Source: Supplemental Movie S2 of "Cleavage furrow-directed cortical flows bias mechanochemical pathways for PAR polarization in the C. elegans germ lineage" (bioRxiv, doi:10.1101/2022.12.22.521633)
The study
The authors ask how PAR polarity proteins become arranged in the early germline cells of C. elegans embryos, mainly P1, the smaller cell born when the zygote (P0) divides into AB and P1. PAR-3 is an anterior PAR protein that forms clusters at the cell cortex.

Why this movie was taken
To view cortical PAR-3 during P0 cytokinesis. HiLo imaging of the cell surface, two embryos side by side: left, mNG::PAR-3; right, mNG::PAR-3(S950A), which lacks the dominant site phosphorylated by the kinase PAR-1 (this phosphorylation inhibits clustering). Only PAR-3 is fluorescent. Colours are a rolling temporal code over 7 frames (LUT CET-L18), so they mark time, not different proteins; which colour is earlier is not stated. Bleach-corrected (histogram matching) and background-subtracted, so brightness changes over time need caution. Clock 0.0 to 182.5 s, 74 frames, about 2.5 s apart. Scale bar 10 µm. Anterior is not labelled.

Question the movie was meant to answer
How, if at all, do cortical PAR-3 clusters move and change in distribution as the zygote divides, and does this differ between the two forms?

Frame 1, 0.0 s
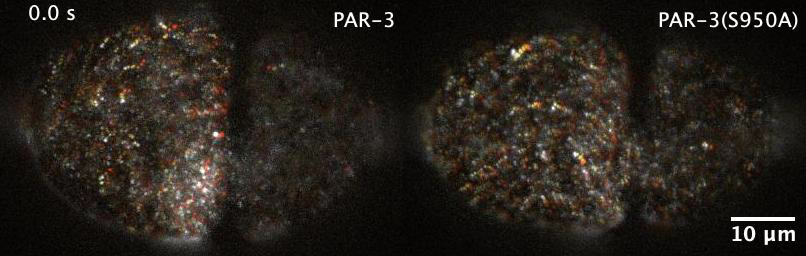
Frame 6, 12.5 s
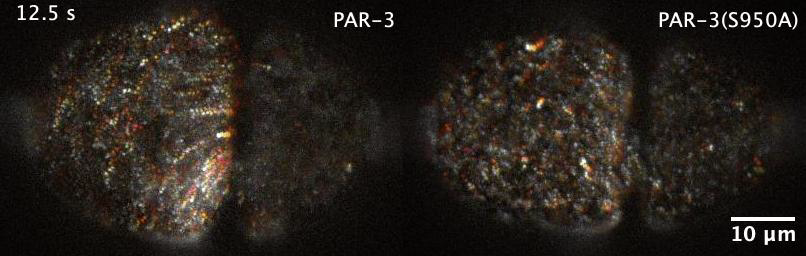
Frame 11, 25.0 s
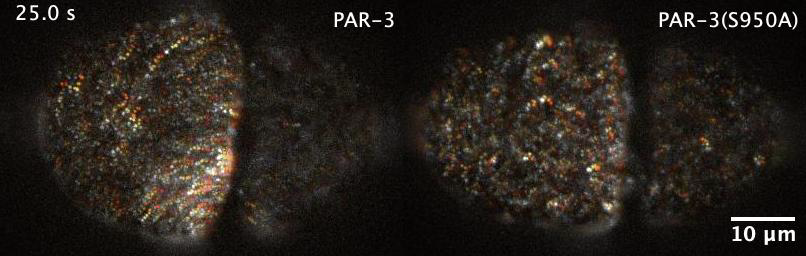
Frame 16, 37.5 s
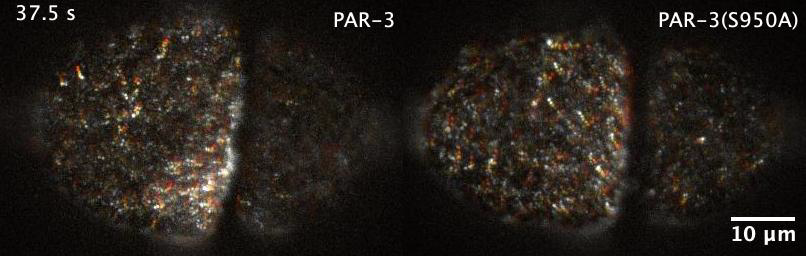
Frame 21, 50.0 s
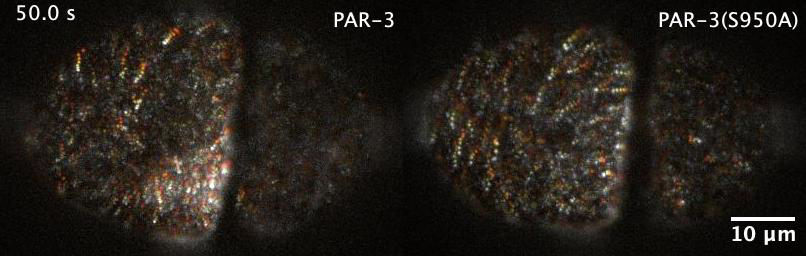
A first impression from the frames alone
Clusters that escape PAR-1 control are carried toward AB and leave newborn P1 with an AB-facing PAR-3 bias. Seen: mutant P1 starts with clusters scattered over its surface. Clusters beside the furrow move toward AB, opposite to AB's own furrow-directed movement, and from about 130 s the AB-facing half is denser. The bias persists when traces are compact (155-160 s), so it is not only an effect of moving streaks. Established: P1 polarizes again after birth, and PAR-1 phosphorylation limits PAR-3 clustering. Inference: cytokinetic flow into the furrow could give P1 an early anterior cue inherited from the mother's division. Circumferential sweeping from the crowded flank, rolling, and posterior curvature out of focus could supply part of the gradient.

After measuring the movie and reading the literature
Mutant PAR-3 clusters gather beside the division furrow
In one worm embryo carrying a PAR-3 that resists the kinase PAR-1, clusters on the newborn germline cell drift toward the sister cell and the surface beside the closing furrow brightens; the paper already reports this drift and proposes the resulting pool as the cell's front marker, but the drift measured here does not by itself account for the surface brightening.

A test went against the mechanism, so it comes first. If cluster drift built the AB-facing bias on mutant P1, inflow should match the gain. It does not: between 90 and 152 s the flank beside the furrow gained about 38,300 brightness units, while measured flow supplies about 3,600. Axial drift alone would drain the patch, because clusters leave toward AB faster than they arrive. A simulation shows the velocity method can read 22-33% low, not tenfold.

The observation itself holds in this one S950A embryo. The anterior/posterior intensity ratio on P1 rises from 1.2 to 1.9; 18 of 18 late frames exceed the early maximum, against 0 of 18 in the one wild-type embryo. The spot ratio rises at all four thresholds, from twofold to tenfold depending on threshold. Clusters in anterior P1 drift toward AB in 10 of 10 time segments, opposite to AB in 9 of 10, many of those weak. Corrections to the first reader: a weak gradient was there at time zero, growth starts near 90 s, and it starts beside the last open part of the furrow. Against a clean contrast, wild-type P1 spots also rise in number, in front and back alike.

The biology is the authors' own. The zygote's cortex flows from both sides into the furrow. Without PAR-1 control, clusters persist on P1 and report that flow. Fig. 4B marks it with an arrow on mutant P1, and the text calls the transport especially prominent for S950A. Fig. 5 and S6 show a P1-side contact pool lacking in a membrane marker, with outer membrane near zero. In Movie S3 the S950A contact at 5.5 min is 63 and 51 grey levels above cytoplasm mid-contact, 2-23 elsewhere, 2 at the pole. Fig. 6 shows the same gathering giving mirror polarity in 8 of 8 symmetrized embryos. Late flow in P1 begins only 7-8 min after cytokinesis, after this movie.

I therefore hold that furrow-directed flow causes the drift (about 85%), but only about 40% that it is the main cause of the free-surface brightening. Rotation from a crowded flank is the strongest rival: AB and P1 share the late circumferential direction, and such rotation is known under load. Local recruitment and focus change remain open, since no membrane marker is present. That the surface patch acts as a polarity cue is untested; the movie ends before P1 polarizes, and the nmy-2(ts) shift came three minutes after cytokinesis. Nothing here generalizes past one embryo, and the main claim is already in the paper.

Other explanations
(1) Whole-cortex rotation or rolling brings a crowded, unseen flank into view or focus. For: AB and P1 share late circumferential direction; circumferential influx is the only positive net term; rotational flow under load is known (PMC6803361) and embryos were mounted with 18.8 um beads. Against: posterior P1 turns little (-0.1 to -0.7 um/min), so not rigid; axial drift not predicted. About 30% as main cause; contributor about 60%.
(2) Local recruitment or growth of clusters near the furrow. For: gain far exceeds measured transport. Against: nothing decisive; positive feedback on PAR-3 recruitment is known in zygotes (PMC11383301). About 15% as main cause.
(3) Focus or curvature change, or out-of-focus furrow membrane. Explains the starting gradient in both embryos. For: the budget gap could be surface coming into focus. Against: wild-type P1 ratio does not rise, spot counts rise with the furrow edge left out; but no membrane marker, different embryo. About 15% as main cause.
(4) Streak length: unlikely, the bias remains in the near single-time channel, though some blending remains.
(5) Histogram-matching bleach correction: cannot easily change a within-cell ratio.

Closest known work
Nearest, opened: the source preprint 10.1101/2022.12.22.521633, same movie and same claim. Left over: only the free-surface density ratio and its failed flux budget, n=1. PMC10238861 (passages opened): anterior and posterior PARs are advected alike by zygote flow; no S950A P1 measurement in the passages read. PMC11383301 (passages opened): zygote PAR-3 asymmetry lasts without PAR-1 through oligomerization and recruitment feedback; differs in cell and stage. PMC6803361 (passages opened): NMY-2 flows from both poles meet at the P0 equator, with rotation under load; no PAR-3 in the passages read. PMC7394549, PMC6063732, PMC9799973: search abstracts only. Pittman and Skop 2012, PAR-3 at the furrow: not opened, cited by the preprint.

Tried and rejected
First velocity script crashed; redone with a rigid-shift control and a blended moving-cluster control. P1 edge tracking uninformative because the threshold reached the crop edge. My earlier view that axial transport is 85% likely as the main cause of the patch was dropped after the flux budget. My earlier statement that wild-type P1 stays flat holds for intensity ratio, not for spot counts, which rise. Uniform AB-facing-half accumulation rejected: it begins in the furrow flank. Single-cluster tracking not attempted. Two searches for a published version found nothing relevant. In late frames (150-182 s) flank brightness falls (-20,000 units against -12,700 predicted), so flow then carries signal away into the contact side or it is lost.

